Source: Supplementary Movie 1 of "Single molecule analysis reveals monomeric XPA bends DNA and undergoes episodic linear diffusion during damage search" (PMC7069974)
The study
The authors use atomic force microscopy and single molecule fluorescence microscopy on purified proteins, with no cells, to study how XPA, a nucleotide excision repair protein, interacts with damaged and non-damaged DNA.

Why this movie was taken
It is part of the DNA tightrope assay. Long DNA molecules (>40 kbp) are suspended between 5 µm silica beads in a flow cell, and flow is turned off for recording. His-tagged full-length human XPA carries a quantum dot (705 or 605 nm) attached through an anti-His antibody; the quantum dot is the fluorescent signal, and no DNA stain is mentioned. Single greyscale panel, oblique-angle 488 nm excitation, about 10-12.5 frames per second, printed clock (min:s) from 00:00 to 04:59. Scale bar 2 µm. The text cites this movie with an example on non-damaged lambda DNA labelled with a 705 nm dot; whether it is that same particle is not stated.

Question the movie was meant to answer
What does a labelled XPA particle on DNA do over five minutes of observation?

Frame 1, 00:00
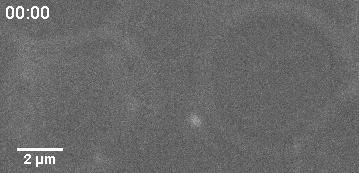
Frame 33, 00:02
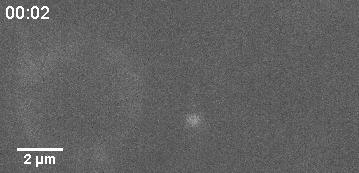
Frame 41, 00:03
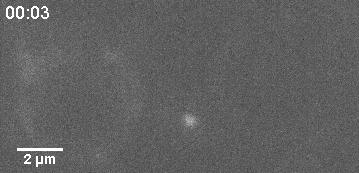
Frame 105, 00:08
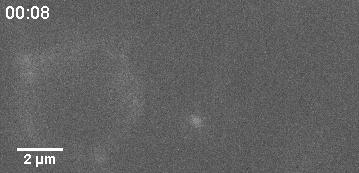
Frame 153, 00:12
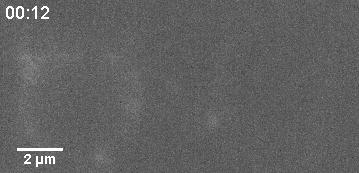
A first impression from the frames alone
One place on nominally uniform DNA repeatedly captures XPA, and approach from either side ends in capture. Seen: the particle holds the same place at 00:00-00:02, 00:07-00:10, 00:38-00:44, 01:09-02:55 (with slips), 03:02-03:29, 03:32-03:35 and 03:54-04:22, and fresh returns come from both sides. In the notes' tracking, every lasting return to this place ends in a hold. Apart from an overshoot of about 0.1 µm near 00:06, no long run from one side to the other passes it without stopping. Inference: the place acts as an efficient trap and perhaps a gate, so the stop is set largely by the DNA there and not only by a change in XPA. An easily bent sequence, a nick or chance lesion, or contact with something unseen are all possible.

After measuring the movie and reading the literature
XPA keeps returning to one DNA spot
One labelled XPA repair protein returned to the same spot on nominally undamaged DNA after all 6 of its completed long excursions, a behaviour the paper already shows for this very particle, but it also slipped past the spot without a lasting stop, so a gate is not shown.

XPA is a nucleotide excision repair protein that must find distorted DNA in a vast excess of normal helix. Here one quantum-dot-labelled XPA moves along a stretched DNA for five minutes. The first reader saw it repeatedly stop at one place and proposed a trap, perhaps a gate, that captures every arrival from either side.

The cause could not be tested: there is one unstained molecule, no sequence orientation, and only every seventh frame. What can be said is about positions.

The repeated stopping is real. After correction for stage drift, the holds agree within about 36 nm and contain 57% of samples. The spot leaves fully and comes back, so it is not a fixed object. Of seven lasting excursions six ended in a hold there and one was still out when the movie ended. Counting brief slips, 16 of 19 returns stayed at least 2.3 s.

The stronger claims fail. Only two returns come from the left. At 7 s the particle overshoots the site before settling, as the authors' full-rate trace also shows. At 176 s it crosses right to left, seen at the site in one sample, and stays about 5 s beyond it. So both complete crossings first passed the site. At 56 s it comes within about 0.3 µm and turns back, and it is away for the last 37 s. Nor is the place unique: another 1.08 µm away holds it twice, though that one lies on the imaged rim of the right bead.

Is the coincidence more than chance? Pauses placed uniformly would cluster this tightly with p = 0.00016, but pauses weighted by where the mobile particle roams give p = 0.15, so clustering alone does not settle it. What favours a real site is that few mobile samples lie near it (5%), while visits there are long in 17 of 20 cases against 3 of 106 in the loose zone. Confinement also favours returns, since roaming is bounded. A preferred place is therefore likely; DNA sequence, damage, an unseen object, or a change in XPA triggered there all remain open. The other two movies do not help.

The paper already reports this. Fig. 5c is this particle, with both pause sites arrowed, and the text says XPA prefers and returns to certain positions and suggests A-tract junctions, spontaneous damage or melting. XPC's constrained motion has been correlated with AT-tracks on lambda, and TRF proteins show position-set wells. Only capture per crossing is left unmeasured, with too few events here to measure it.

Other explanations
1. Unseen attachment, second strand, dark XPA or debris, about 25%. For: no DNA stain, one molecule; brightness falls from left to right (medians 1068-1133 left, 785 at hold, 383-491 right), so geometry or lighting varies along the track. Against: motion stays on one line, y SD 0.45 px, and no spot remains behind.
2. Bead contact: under 10% for the main site; a real concern for the second. The bright ring of the right bead crosses the track near +22 px (inner edge +34 px), so the +25 px site lies on the imaged rim.
3. Site-independent protein switching, about 5%: uniform-placement null p = 0.00016, but occupancy-weighted any-window null p = 0.15. A protein change that happens preferentially at the site is fully compatible and cannot be separated.
4. Confinement as a contributor, about 25%: roaming never goes beyond +27 px and mean squared displacement levels off, 0.034 to about 0.07 µm², so returns to the left edge are favoured. It does not by itself explain the long holds.
5. Drift, repeated frames or tracking bias, under 2%.

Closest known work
Nearest: PMC7069974 (source, opened): same particle, same returns, same candidate causes. Left as new: only capture-per-crossing counts, from too few events.
PMC6895271 (opened in passages): human XPC-RAD23B on oriented lambda DNA; constrained motion correlates with AT-tracks and reverses with DNA orientation, read as temporary trapping. Different protein; no repeated capture of one molecule at one point in the passages read.
PMC3936710 (opened in passages): TRF1/TRF2 slow at telomeric repeats as landscape wells, with an edge barrier and arrival of 73% against 98% simulated. Known sequence, different protein.
PMC8602339 (opened in passages): review repeating the XPA result; no capture or gate analysis seen.

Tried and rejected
Drift or stuck object (rejected). Repeated or spliced frames (rejected). First registration failed on a library argument, replaced. Uniqueness of the site (rejected: +25 px also holds). Absence of bypass (rejected: two passages). My earlier rough (3/45)^4 estimate is withdrawn and replaced by a check, where the occupancy-weighted null is not significant (p = 0.15). An earlier statement that the spot left for 25-37 s is corrected: the four long right-hand absences last about 18-37 s. Full-rate scoring of the whole movie was impossible. A search on repeated pausing returned only transcription, replication and ribosome papers; the SA1 paper cited by the authors did not come up and was not read.

